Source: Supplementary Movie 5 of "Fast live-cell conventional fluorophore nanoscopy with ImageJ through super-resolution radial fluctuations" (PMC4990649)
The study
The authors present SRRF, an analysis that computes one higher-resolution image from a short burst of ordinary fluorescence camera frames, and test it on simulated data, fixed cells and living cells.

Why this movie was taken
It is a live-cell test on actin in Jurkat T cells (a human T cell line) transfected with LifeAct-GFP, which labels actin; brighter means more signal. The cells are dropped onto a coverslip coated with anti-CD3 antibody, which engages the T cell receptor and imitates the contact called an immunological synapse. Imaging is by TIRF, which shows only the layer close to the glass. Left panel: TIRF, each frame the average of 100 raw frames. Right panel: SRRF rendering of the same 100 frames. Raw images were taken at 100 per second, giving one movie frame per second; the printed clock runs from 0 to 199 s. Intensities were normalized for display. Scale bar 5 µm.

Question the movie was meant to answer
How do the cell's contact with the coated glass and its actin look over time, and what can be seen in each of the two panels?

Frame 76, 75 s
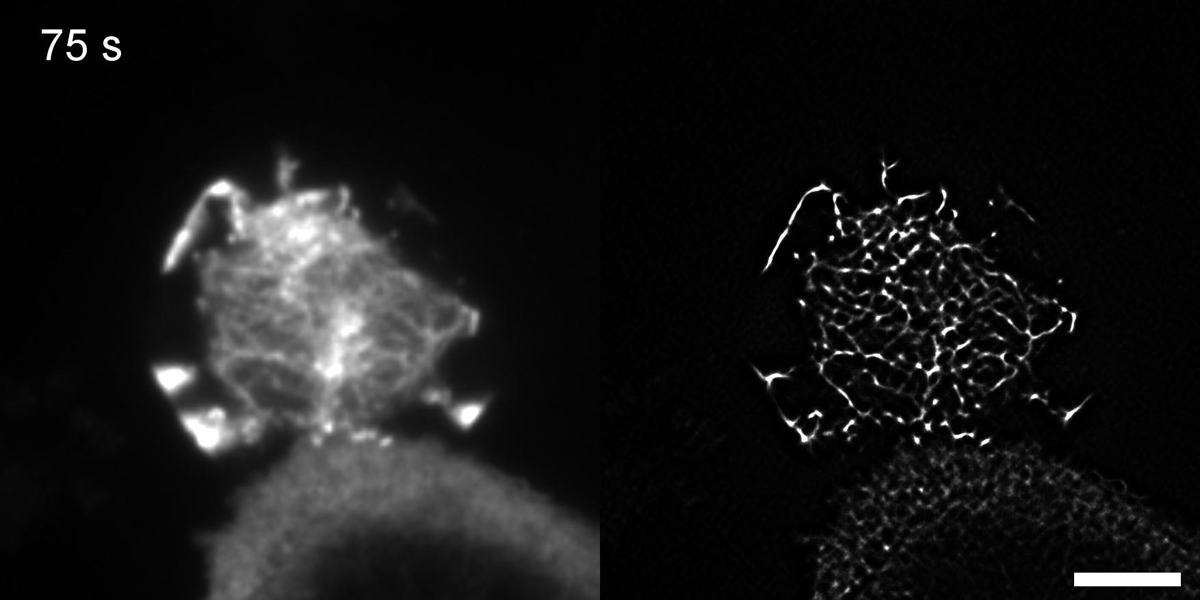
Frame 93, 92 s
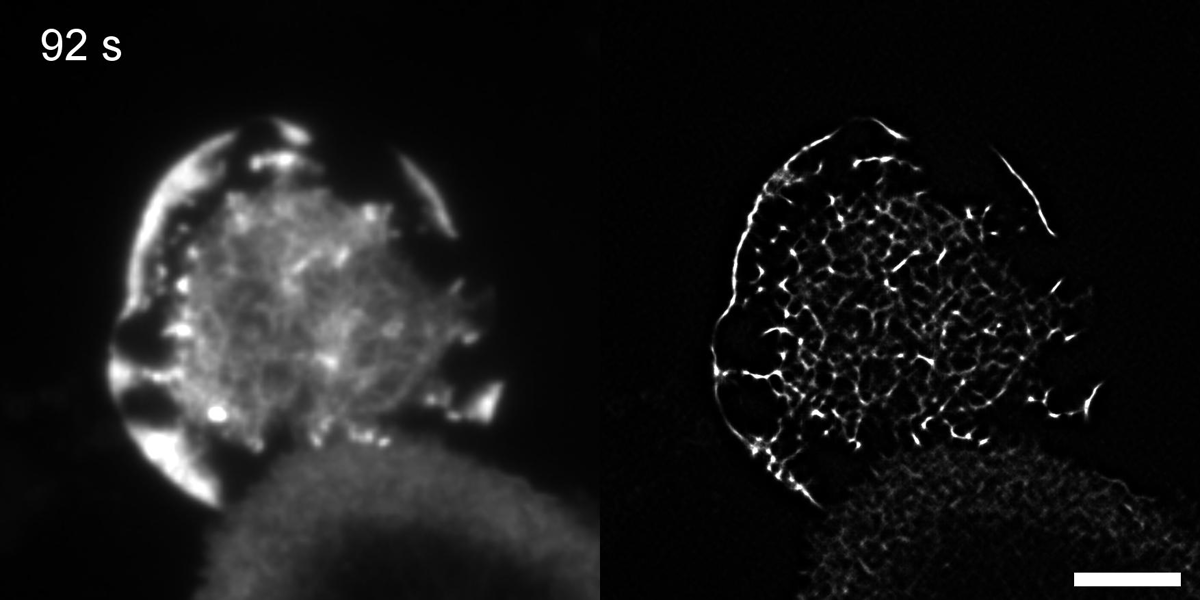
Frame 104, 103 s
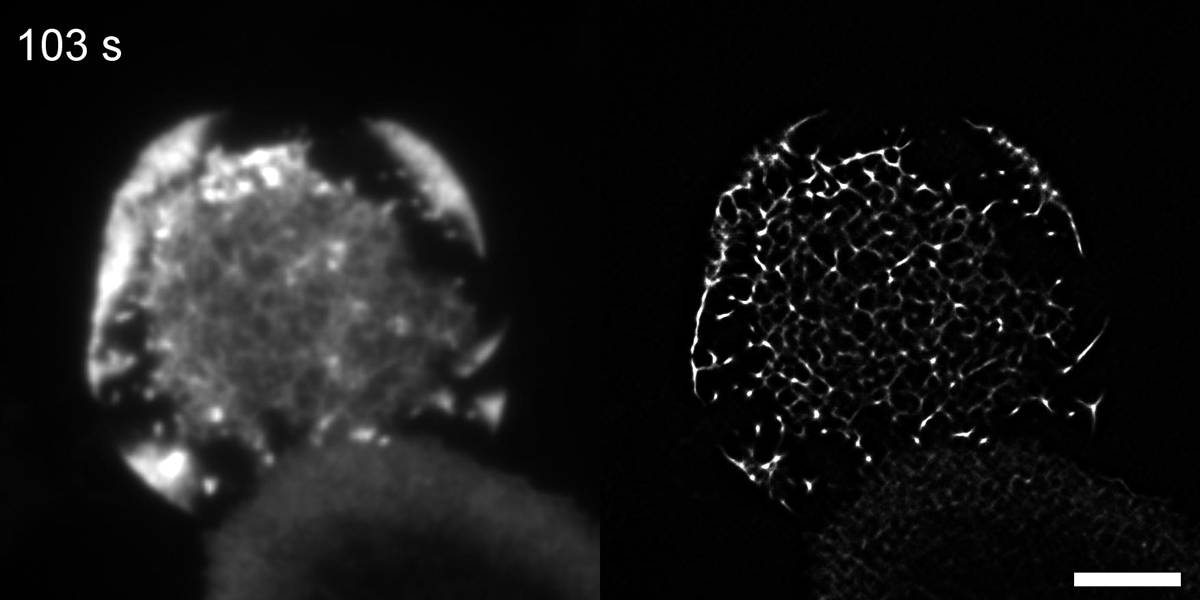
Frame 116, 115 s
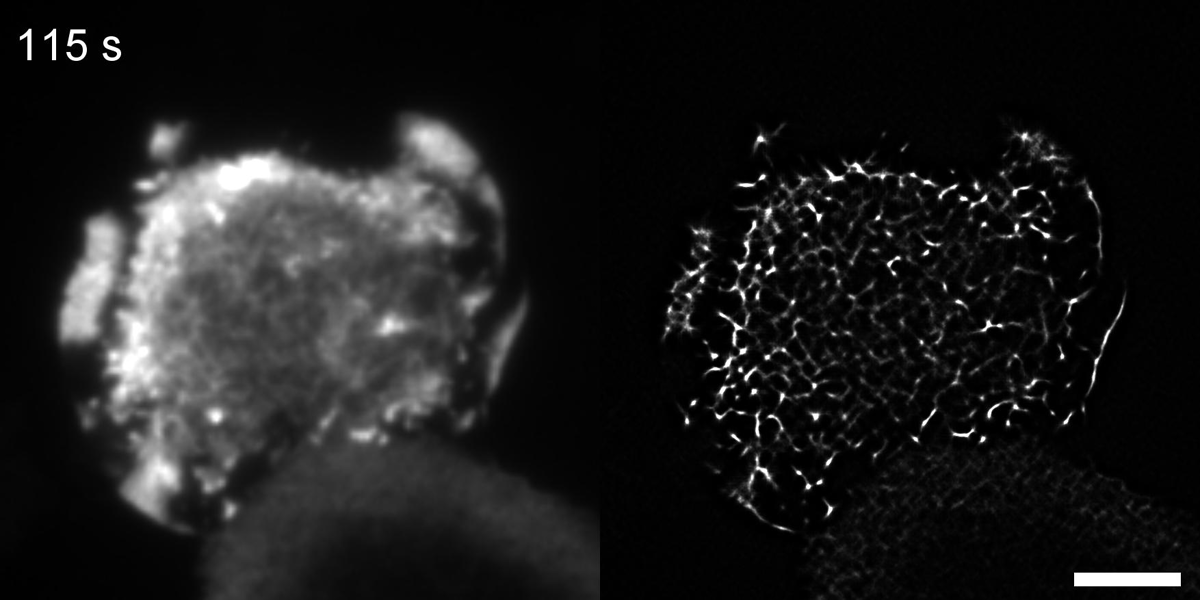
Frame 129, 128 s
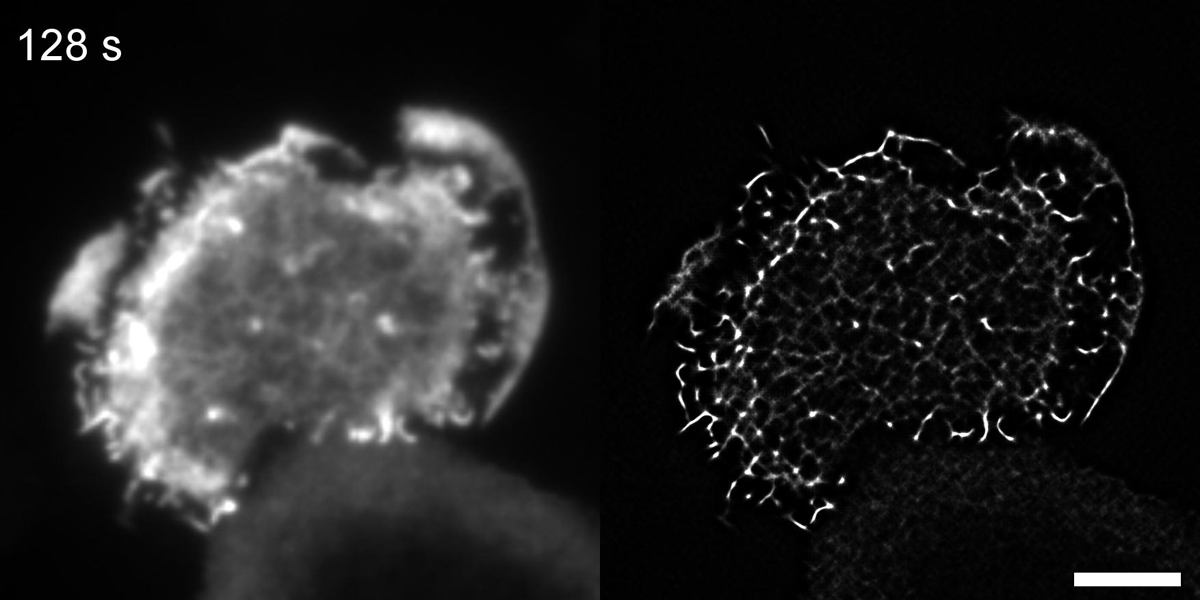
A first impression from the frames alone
One actin focus stays fixed to the glass for about 100 s while the contact is rebuilt around it. Seen: a compact LifeAct focus emerges with the renewed patch near the neighbour (hooked at 75 s, very bright at 79 s). It can be followed in nearly every close-up until it fades around 181-187 s. By eye it moves only a few tenths of a micrometre, while the margin passes it, the core mesh reorganizes and a ring forms. No comparable spot is there at 56-68 s, when the site lies in or beside a dark pocket, so pre-existing debris or a hot pixel is unlikely. Known: immobilized anti-CD3 can hold engaged receptors in place, and T cells form actin foci at receptor microclusters. Inference: this may be a receptor-anchored or podosome-like actin site outliving its surrounding network. The notes mention it only as one of several foci and miss its persistence and immobility.

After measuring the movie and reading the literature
One actin spot stays put in spreading cell
In one T cell line cell spreading over antibody-coated glass, one bright actin spot forms just behind the advancing edge and stays within a few tenths of a micrometre for about two minutes while the edge moves several micrometres beyond it; what holds it there is not shown.

This is one focus in one cell, with one label, so its cause is untested. What is seen is firm.

A Jurkat cell landing on anti-CD3-coated glass advances by throwing out actin-rich patches of leading edge. At its lower left, a thin arc of edge lies across one small site at 43-53 s; the site then sits in or beside a gap between two bright patches until about 67 s. When the edge resumes, a compact spot separates from the rear of the new patch at 75-77 s. The edge goes on to about 7 µm beyond it, leaving the spot inside the contact.

The first reader's description holds. Blind linking finds an unbroken 117 s track with 305 nm net movement. It is still a weak peak in the last frame, so it dims rather than ends at 181-187 s. Among 46 equally bright tracks well inside the contact, four last 97 s or more: this one, and three along the neighbour border. Away from that border the next-longest lasts 54 s and moves 1.5 µm. The image pattern at the focus correlates at 0.80 after 40 s, against a median of 0.17 in interior patches. Drift, a hot pixel and SRRF processing are excluded by the registered neighbour cell, the late appearance and the plain TIRF signal. TIRF is saturated in the first 25 s; a nearby SRRF peak bridges that interval.

Against a special status: the border features are just as fixed, and flow measurement does not clearly separate the focus from the core mesh. The other three T-cell movies show no equivalent (0 of 3), but last 51 s and start with spread cells.

What holds it is inference. Local anchoring to clustered immobile antibody is simplest: printed anti-CD3 dots on glass make T cells polymerise actin on contact. A speck on the glass, a membrane fold or a LifeAct aggregate would look similar, and that only one formed on a uniform coating favours a local irregularity. "Podosome-like" has no specific support here.

The source paper prints this cell in Figure 4a with the spot visible but unmarked, and the passages read do not discuss it. Actin foci at receptor clusters are well known in primary T cells. The mild surprise is the cell line: two papers report no such foci in Jurkat cells, both on fluid bilayers, though one marks immobile actin features in Jurkat kymographs. This is a new case of a known kind.

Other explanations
1. Coating or surface defect (antibody aggregate, debris, scratch) that pins membrane and provokes actin. FOR: one interior site only, and earlier leading edges stopped there at f44-68. AGAINST: nothing visible before contact, though a non-fluorescent defect would be invisible. About 25%; an antibody aggregate would also satisfy the best explanation, so these overlap.

2. Membrane fold or bump, retraction remnant or trapped filopodium bringing more cortex into the TIRF field. FOR: born at the rear of a folding lamellipodial patch, beside a loop. AGAINST: lasts >100 s in a remodelling mesh. No membrane marker; not excluded. About 20%.

3. LifeAct-GFP aggregate or vesicle near the membrane. FOR: compact (display FWHM about 0.67 µm from f120), nearly immobile. AGAINST: appears abruptly with the edge patch and fades slowly. No FRAP; not excluded. About 10%.

4. Successive unrelated spots at one place. AGAINST: one unbroken track and a minimum well above 365 control positions; an SRRF peak stays within 151 nm through the saturated interval. Under 5%.

5. Hot pixel, drift, splice or SRRF artefact. AGAINST: absent before f75, wanders 0.2-0.3 µm, neighbour registered, no repeated-frame signature, seen in TIRF itself. Under 1%.

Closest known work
NEAREST: PMC4355629 (opened by passages). WASP-dependent actin foci at TCR microclusters in primary T cells; immobile anti-CD3 microdots on glass trigger local Arp2/3-dependent actin on contact, followed live with LifeAct-GFP and kymographs. Same: actin spot at a fixed place, starting at contact. Different: primary human CD4 cells, printed labelled dots plus ICAM1. It reports foci absent in Jurkat cells on bilayers and suggests any may be too small or too transient. Left as new: a stationary focus lasting over 100 s in a Jurkat cell on plain coated glass, n = 1.

PMC6898998 (opened by passages): foci in primary but not Jurkat cells on bilayers. Same: kymographs mark immobile F-actin features in mouse and Jurkat cells, which narrows the novelty. Different: fluid bilayer; no single long-lived Jurkat focus in the passages read.

PMC6917489 (opened by passages): Arp2/3 actin foci in B cells with measured lifetimes and mobility; other cell type, membrane-sheet antigen.

PMC12936205 (opened by passages): microclusters moved outward by actin waves, on bilayers; moving, not fixed.

PMC12993941 (not opened; abstract opening only): immobile ICAM1 disrupts actin flow and TCR centralisation.

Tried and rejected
A first tracker seeded 28 px off the spot wandered and was discarded; reseeded tracking and two blind linkings agree. PIV was not used as evidence: the ring of patches gave 69 nm/s but probably includes mismatches, and the core median (21.3 nm/s) is close to the focus (13.5 nm/s). Uniqueness in immobility was rejected: three border features are as static. Some control patches in a check reached 0.80 at 40 s lag, equal to the focus, because the grid ran into the border features; they were re-run in the interior. Absolute turnover was not attempted because display intensity is normalised and early frames are saturated.

